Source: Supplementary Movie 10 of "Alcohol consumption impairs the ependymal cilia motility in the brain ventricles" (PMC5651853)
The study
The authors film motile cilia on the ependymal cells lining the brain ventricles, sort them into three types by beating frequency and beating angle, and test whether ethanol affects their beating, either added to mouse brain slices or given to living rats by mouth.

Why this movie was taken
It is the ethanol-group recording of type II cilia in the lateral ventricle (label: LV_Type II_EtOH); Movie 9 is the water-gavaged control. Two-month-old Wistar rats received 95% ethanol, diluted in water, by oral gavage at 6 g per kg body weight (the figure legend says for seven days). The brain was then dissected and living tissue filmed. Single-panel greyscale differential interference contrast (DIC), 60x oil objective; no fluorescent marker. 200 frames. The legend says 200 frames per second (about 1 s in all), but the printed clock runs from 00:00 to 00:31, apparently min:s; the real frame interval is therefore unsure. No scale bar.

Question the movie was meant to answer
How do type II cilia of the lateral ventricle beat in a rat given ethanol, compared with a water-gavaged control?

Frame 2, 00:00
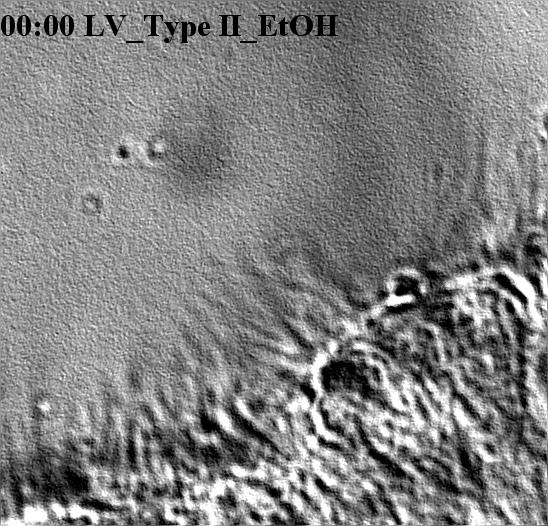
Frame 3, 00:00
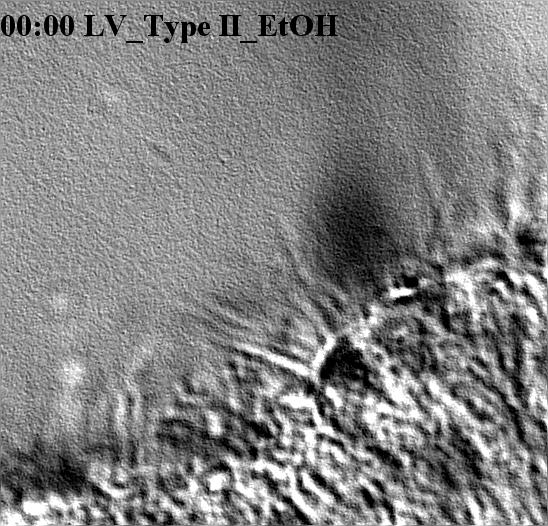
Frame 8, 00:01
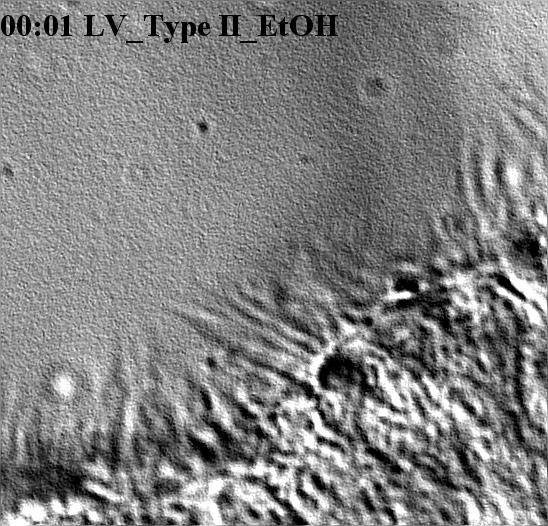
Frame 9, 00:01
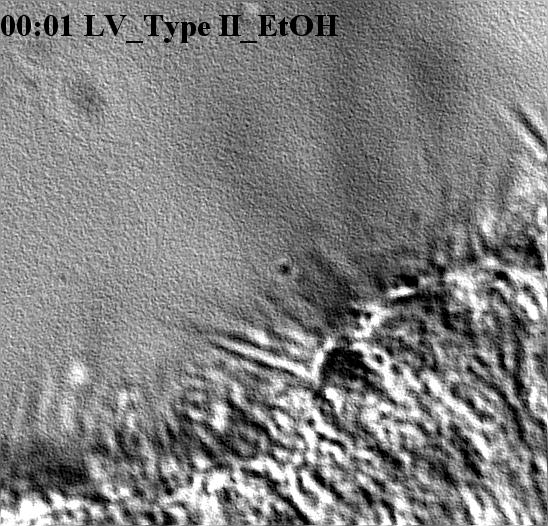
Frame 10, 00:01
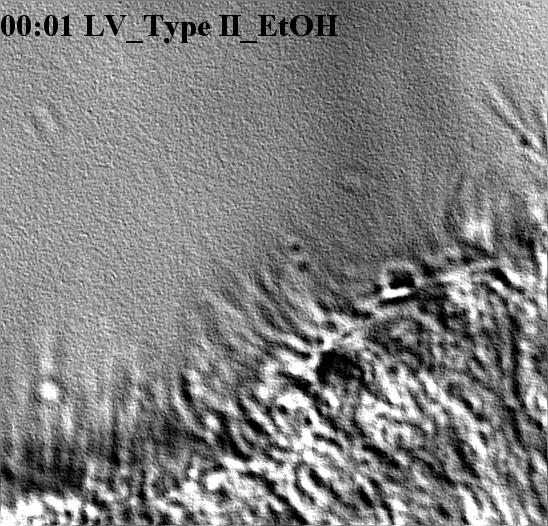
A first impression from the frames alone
Sharp cells and particles vanish between consecutive frames, which conflicts with a 5 ms frame interval. Seen: large bodies are resolved with crisp internal detail in single frames (two-lobed body at 64, clump at 103, granular cell at 123, ringed and striped bodies at 177). The notes record several of them gone from their place by the next frame. Inference: at 200 frames per second, moving a cell-sized body a cell length or more, or several micrometres out of focus, takes speeds near or above 1 mm/s. That speed should also smear the body unless the exposure is very short. A longer real interval between displayed frames would explain both the sharpness and the turnover with ordinary flow. The rate near 60 Hz rests wholly on the 200 frames per second figure, so it would fall or become an alias. Against a much longer interval: ciliary postures recur about every 3.3 frames for the whole movie, and an alias of a fast beat would need improbably steady beating. The two clocks in the scene disagree. Fast bath flow with a strobed or very short exposure remains possible.

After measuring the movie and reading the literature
Drifting debris conflicts with the cilia movie's clock
In 4 of 4 rat cilia movies examined no floating particles could be followed from one frame to the next, which is hard to square with 200 frames per second; the paper computed time as exposure times number of frames, so the time base of these movies may be wrong, but this was not proved.

Beating cilia sweep loose cells and debris past the ventricle wall, and that debris is a second clock. In Movie 10 it disagrees with the stated 200 frames per second. What could not be tested comes first: there were no camera timestamps, exposure records or bead calibration, so the true interval and the cause are inferred. One measurement, the narrow ciliary lines described below, goes against a long interval.

Seen: 4 of 4 named bodies, at frames 64, 103, 123 and 177, are missing from the frames on either side. A search for shared displacement found none in Movie 10, though it recovered injected tracks when a fifth of particles persisted, and it followed real debris for eight frames in mouse Movie 1. Three of three other rat movies also lacked persistence, one of them (MOESM14) without an injection control. One of these files is labelled control, so ethanol is not needed. Mouse Movie 2 was equivocal.

Inferred: the frame-123 body moved about 136 px, or left focus, within one interval, while its granules are 9-18 px wide in all directions. For steady in-plane motion the interval then exceeds the exposure several times over. This rests on one body; most small specks are elongated (median 8 by 21 px), which may include smear. The Methods suggest a cause: time-lapse imaging at 5-10 ms exposure, with time calculated as exposure multiplied by frame number. That ignores readout and transfer, and 10 ms exposures cannot give 200 frames per second.

Against: registered movies show narrow lines confined to single tufts, at 0.465 cycles per frame here and at 0.130 in the labelled control. At 5 ms they need Q of 16-37, which is ordinary; at the printed 0.16 s, 370-710. Printed clocks differ between movies and prove nothing alone. High-speed work puts rat ependyma near 36 Hz, close to the source's type II values, so the published numbers are not implausible in themselves.

The first reader's 3.3-frame recurrence is partly tissue motion: the 0.30 line is as strong in tissue as in cilia, and a 0.35 line shakes tissue in three recordings. Other tuft lines are truly ciliary, so the objection to 0.16 s survives.

The source plots type II at about 42 and 32 Hz on this clock; its commentary does not raise timing. The nearest known work shows that undersampling falsifies ependymal beat frequency. This is a new case of a known kind, a doubtful time base in four movies, not new biology. Three of five opened files also carry labels that contradict their legends.

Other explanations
1. True 5 ms spacing, fast flow and very short or strobed exposure (about 17%). For: ordinary Q of the ciliary lines; elongated specks. Against: stated 5-10 ms exposure; about 3 mm/s or more needed at an assumed 0.12 micrometres/px; Movie 1 drifts only about 13 px per frame at the same stated rate. Not excluded.
2. Decimated export of a real 200 fps recording (about 15%, part of the 75%). For: 0.16 s is exactly 32 x 5 ms. Against: the Methods equate 200 frames with 1 s. If true, the paper's own counts on the full recordings could be right.
3. Particles leave by defocus without great speed (about 5%). For: defocused bodies occur (121, 126, 182). Against: needs large axial moves in and out within single intervals.
4. Spliced, shuffled or repeated frames (about 3%). Against: no repeats (smallest frame difference 30 grey levels) and narrow temporal lines.
5. On the first reader's 3.3-frame recurrence: partly tissue motion. A tissue shift line near 0.35 cycles/frame occurs in 3 rat recordings, and 0.30 is as strong in Movie 10 tissue (2.64x) as in cilia (2.27x) after registration. It peaks at one tuft and the tissue under it, so a ciliary source is possible. Other tuft lines (0.465; 0.130) are confined to cilia, so vibration does not explain them.

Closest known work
Nearest: PMC9178357 (opened in passages): ependymal and airway movies taken at >600 fps and down-sampled; recommends at least 3-4 times the fastest beat frequency. Same: too low a frame rate falsifies beat frequency. Differs: a deliberate test. Left as new: debris used as an independent check on the time base of this one dataset, and the exposure-for-interval formula named as its likely cause.
PMC3555703 (opened in passages): rat ependyma 36.4 Hz at 37 C (400 fps, 1/2000 s shutter), against 18.8 Hz through a 25/s relay. Same: frame-rate limits misread ependymal beating. Against my reading: its true value is close to the source's 32-42 Hz for type II, so the published numbers are not implausible.
PMC3626944 (opened in passages): 400 fps, 0.1-1% ethanol, no significant change in rat ependymal beat ex vivo; different dose, time and route, so not a test of the gavage result.
PMC6945116 (commentary, opened in full): criticises controls and viability; silent on timing.
PMC5651853 (source): has the formula, does not note the conflict.
PMC3607980: abstract only.

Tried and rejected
Lag autocorrelation of the ciliary zone: near zero at lag 1, but synthetic 32-60 Hz cilia at 5 ms also give near zero, so it decides nothing. Synthetic 36 Hz at 160 ms lost its line while real tufts keep theirs: counts against 160 ms. Speck widths as a blur gauge: most specks are elongated, so blur rests on one body. Automatic clock reading failed. Phase drift unreliable for the 0.465 line (near Nyquist). Whole-recording spectra before registration were dominated by shared motion and slow drift. Search for near-wall ependymal flow speeds gave no value that I opened. Could not be run: camera timestamps, exposure, bead calibration, and a published Q for ependymal tufts.

